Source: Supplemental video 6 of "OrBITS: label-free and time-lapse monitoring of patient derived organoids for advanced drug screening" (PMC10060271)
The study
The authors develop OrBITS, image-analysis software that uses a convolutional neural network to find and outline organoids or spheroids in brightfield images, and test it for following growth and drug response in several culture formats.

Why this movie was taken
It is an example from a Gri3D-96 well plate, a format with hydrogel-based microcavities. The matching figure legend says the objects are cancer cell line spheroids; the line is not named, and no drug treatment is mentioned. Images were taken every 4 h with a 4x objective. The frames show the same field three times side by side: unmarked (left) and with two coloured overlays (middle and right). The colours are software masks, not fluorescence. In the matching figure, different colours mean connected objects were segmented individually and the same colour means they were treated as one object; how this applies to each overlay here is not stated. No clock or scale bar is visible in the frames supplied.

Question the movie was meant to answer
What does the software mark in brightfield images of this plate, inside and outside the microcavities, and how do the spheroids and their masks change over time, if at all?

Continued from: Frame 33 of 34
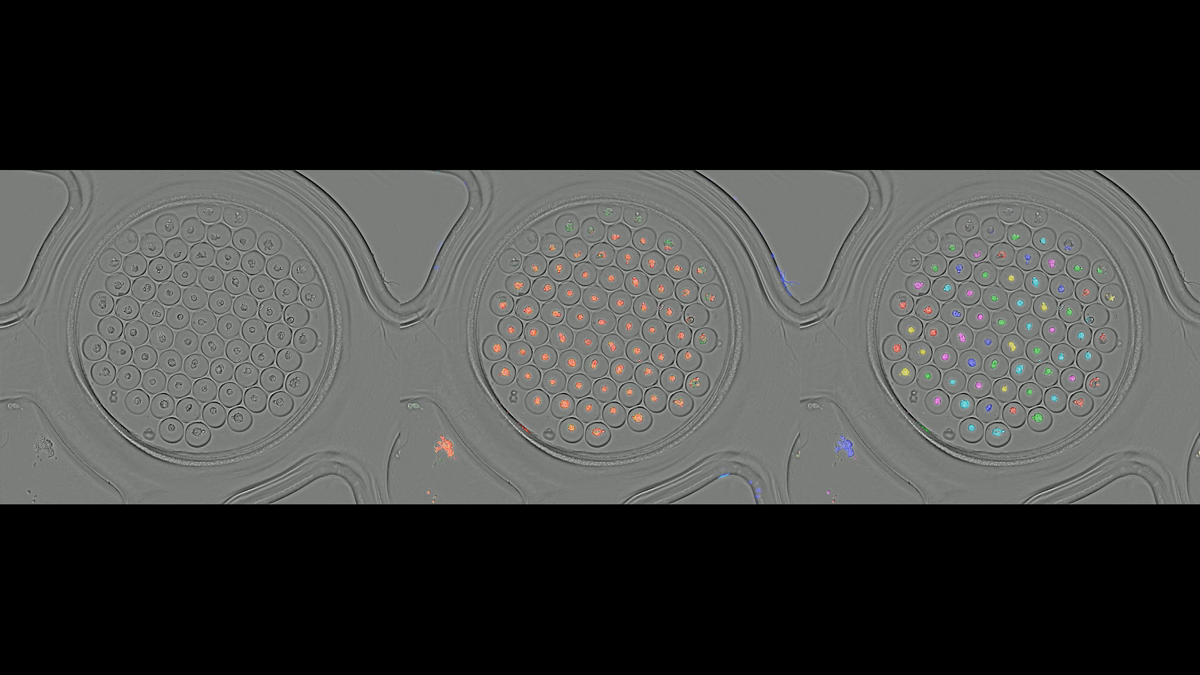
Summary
Cancer cells in hydrogel microcavities gather into spheroids because they grip one another better than the gel. Cadherin adhesion and actomyosin tension probably drive this, helped by the curved floor, although the movie shows no molecules. Each image is shown for two frames, so 17 images 4 h apart span about 64 h. At 0 h most cavities hold ragged clusters. By 4 h these are denser clumps, with about 30% less masked area, and by about 12 h most central aggregates are compact and near-round. They then enlarge slowly: from 12 to 64 h the masked area rises by about 40% in the typical central cavity (42 of 44 increase), and brightfield outlines rise by about 20 to 30%. Aggregation, compaction and then growth is the sequence described in other cell lines (PMC6361217). Division probably contributes here, but swelling, flattening and better mask fit are not excluded.

The largest local gains come from joining. A lower-edge core and a separate group become one aggregate between 12 and 16 h, doubling its masked area. On the flat rim, two clumps touch between 28 and 32 h and draw into one broad body with a knob by about 44 h. In the neighbouring compartment, scattered cells form clumps by 12 h, the drifting clump meets the largest between 52 and 56 h, and a branched cluster remains at 64 h. Several edge groups never compact.

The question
The movie answers this partly. Inside the cavities, the software marks cell aggregates: broken masks over loose clusters at frame 1, then mostly one compact patch per central cavity by frame 7, which enlarges slowly to frame 33. Edge groups keep fragmented masks or lose them (frames 19–33). Outside, both overlays mark probable cell clumps in the neighbouring compartment, which merge through frames 15–33. One overlay also marks plastic edges throughout, in a separate class that the other overlay leaves out, so these may be set aside rather than counted; the classes are not defined. A short stretch of the well's rim is marked in both, a likely false detection. The rim pair stays largely unmasked from frame 19 onward, and a satellite in one central cavity is unmasked from frame 11 until it joins; both are probable misses. Shared colour does not prove fusion (frame 31), because a few colours are reused across the well. Cell identity, viability, the cause of the enlargement and segmentation accuracy remain unresolved without stains or manual outlines.

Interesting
First, clumps in the neighbouring compartment converge from different sides between 44 and 64 h. Fine cell links might pull them, as cell bridges do between melanoma aggregates in Matrigel (PMC5338862), or they might settle toward a low point. I am confident of the convergence but not its cause. Faster, higher-magnification imaging with an actin label, myosin inhibition and inert beads as a settling control would separate these.

Second, rounding is not always lasting: one central spheroid is round until 36 h, then shows two lobes from 40 h to the end with no clump seen arriving, and a rim clump does much the same. Unequal growth, loosening, dying cells or rotation of an already elongated body could explain it. I am sure of the changed outline but not of its cause. Three-dimensional imaging with nuclear and viability labels would test this.

Third, edge cavities often stay loose while central ones compact. Uneven seeding, poor viability or local gel conditions could explain it. The pattern is fairly clear in this one well, but its cause is uncertain. Replicate wells with counted seeding and live/dead staining would test it, and ruling out edge optics would need focus stacks.

